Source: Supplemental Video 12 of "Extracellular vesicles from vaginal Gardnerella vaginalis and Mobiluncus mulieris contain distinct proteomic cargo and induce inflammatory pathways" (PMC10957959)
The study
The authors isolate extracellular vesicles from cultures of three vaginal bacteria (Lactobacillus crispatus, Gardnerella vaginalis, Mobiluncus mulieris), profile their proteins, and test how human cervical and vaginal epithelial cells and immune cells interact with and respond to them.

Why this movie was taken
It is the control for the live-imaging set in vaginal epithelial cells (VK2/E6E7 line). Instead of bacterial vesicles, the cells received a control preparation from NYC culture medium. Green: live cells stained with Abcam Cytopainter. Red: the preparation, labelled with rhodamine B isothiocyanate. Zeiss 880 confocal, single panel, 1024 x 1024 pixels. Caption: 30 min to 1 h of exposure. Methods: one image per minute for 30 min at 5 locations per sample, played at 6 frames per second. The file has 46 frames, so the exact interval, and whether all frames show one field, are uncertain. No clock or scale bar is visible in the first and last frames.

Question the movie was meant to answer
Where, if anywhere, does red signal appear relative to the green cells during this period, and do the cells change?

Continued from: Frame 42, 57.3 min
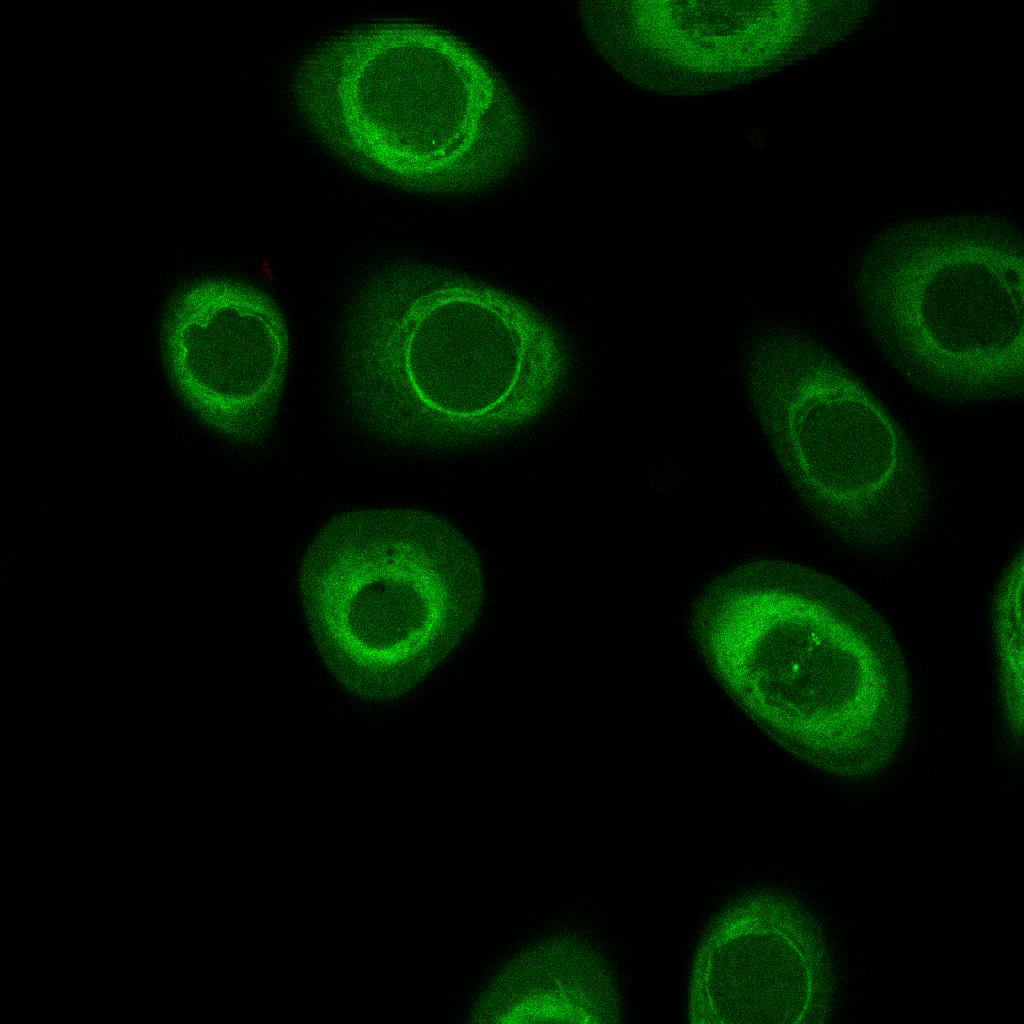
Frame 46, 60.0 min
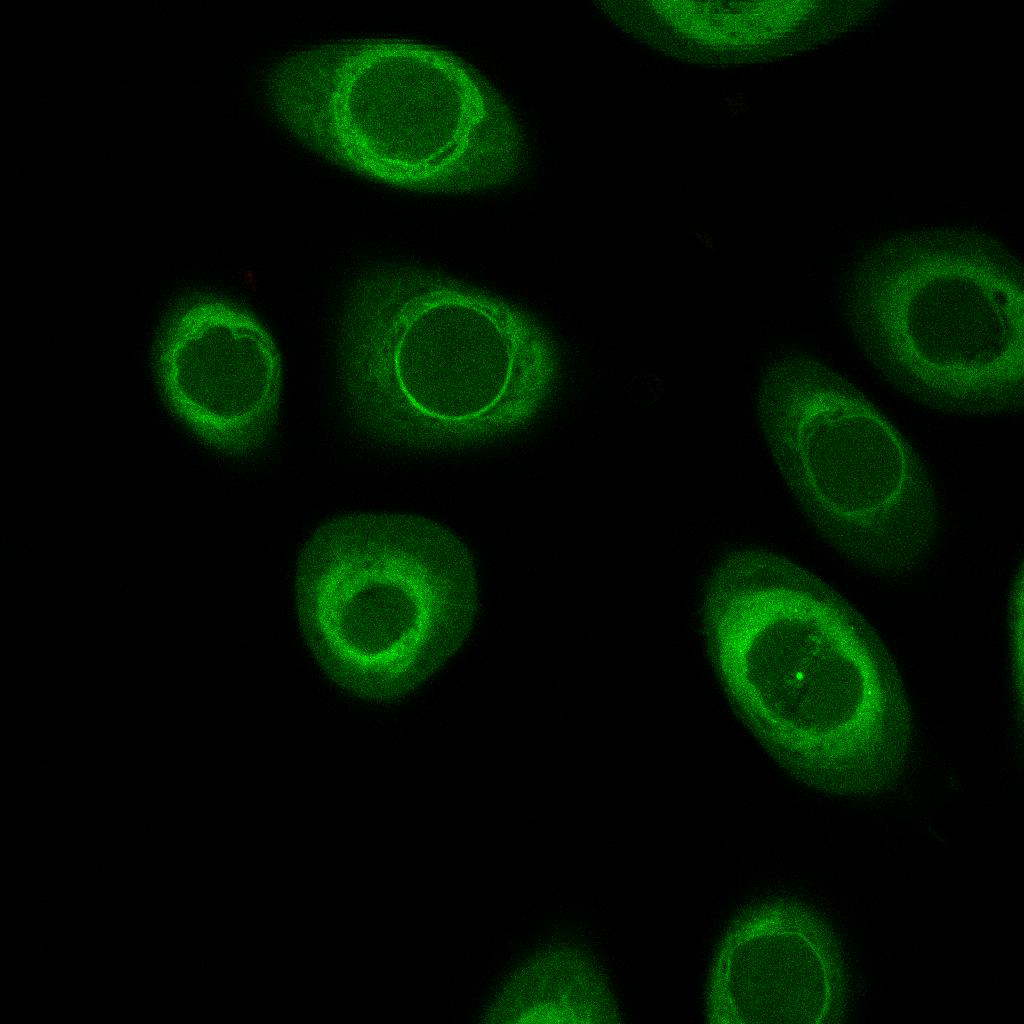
The keratinocytes end the hour motile and without visible injury. The top-left cell extends steadily from its outer end while the opposite end stays nearly in place and the nucleus moves little, so it changes from an oval to a tapered spindle, probably by protruding without yet releasing its rear. The central cell stops travelling, narrows and lengthens at both ends, reversing its earlier shortening. The faint cell moves as a unit, both ends advancing equally.

In the upper-left cell, the nuclear lobes become shallower on one side while a fold beside a doubled membrane opens on the other. The nuclear surface is probably being continually refolded, though a small focus change could contribute.

The central cell's solitary dot fades at about 58 min and is bright again by 59 min, while the cluster brightens and dims on a different schedule and ends weak. This again suggests that they lie at different depths.

The remaining rhodamine cluster fades outside the upper-left cell and does not follow that cell's displacement, further weakening tethering. No convincing intracellular rhodamine appears now, so apart from the earlier speck at the lower cell's nuclear rim, this control shows little background uptake within the sampled section.

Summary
Sparse VK2/E6E7 keratinocytes migrate individually and continually reshape while exposed to the medium preparation. At 30 min several have long tails. By 38 min the upper-right and lower cells have withdrawn theirs, and by about 41 min the upper-left spindle is a compact oval. The upper-right nucleus moves only once its tail tip comes free. Rear release probably involves adhesion loss and actomyosin contraction, although neither is labelled; a slight early focus rise may exaggerate loss of thin margins. The central cell lengthens by 38 min, then shortens, and relocates from about 50 to 57 min, fastest near 52 min. The top-left cell, round at 53 min, is a tapered spindle by 60 min, while the round left cell moves less than half its diameter in the whole file. These divergent paths argue against drift alone.

Cytopainter-rich perinuclear membranes, probably endoplasmic reticulum and perhaps Golgi, rearrange as nuclei move, and the upper-left nucleus becomes notched from about 48 min and then lobed. No blebbing or visible cell loss by lysis occurs, though some cells leave the field. Times assume the stated hour fills the file; at one image per minute, 46 frames would span 45 min.

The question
The movie answers partly. Rhodamine is rare, with at most a few clusters or specks per frame, and mainly extracellular: clusters lie outside or at the margins of the right-hand and upper-left cells. The upper-left one drops almost out of view from about 52 to 56 min and is faint again at 60 min. The main exception is rhodamine on the lower cell's nuclear rim. It is largest at 30 min, shrinks to one speck, stays clear until about 43 min and remains weakly detectable until about 50 min, near the field edge. It kept its place beside the moving nucleus, so it was attached or internalised; one optical section cannot say which. A near-threshold trace lies beside the round cell's nucleus around 35–38 min. Rhodamine over cells falls rather than accumulates. In the companion movies of this cell line with bacterial vesicles, the same detection finds medians of 16–51 rhodamine objects per frame against 2 here, although imaging and display settings may differ. The cells change shape and position but show no visible injury. Without untreated cells, these changes cannot be attributed to the preparation, and signal outside the section or below detection could be missed.

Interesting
1. The central cell carries bright Cytopainter dots over its nucleus from about 31 to 60 min. They travel with it, and one separates from the cluster at about 46–48 min. The cluster and the solitary dot later fade and return at different times, so they probably lie at different depths. They could be nuclear-envelope infoldings, intranuclear bodies or overlying membranes. I am confident they persist, but not of their identity. Z-stacks with lamin and DNA labels would distinguish these.

2. The upper-left cell's nuclear outline is smooth at 38 and 45 min, notched from about 48 min and lobed by 57 min, after the cell became compact. Loss of spreading tension could slacken and fold the envelope, or perinuclear cytoskeleton could indent it. In other epithelial cells, rounding precedes nuclear wrinkles, which reverse on respreading (PMC13650492), and this order fits. Confidence is good for the folding and low for the cause. Lamin imaging with actomyosin or microtubule inhibitors would test this.

3. Dark pockets lie beside the upper-right nucleus from 30 to about 57 min, and similar ones appear in the right-edge cell by 60 min. They may be vacuoles, macropinosomes or lipid droplets; confidence is low. Fluid-phase dextran, LAMP1 and lipid-droplet labels would separate these.

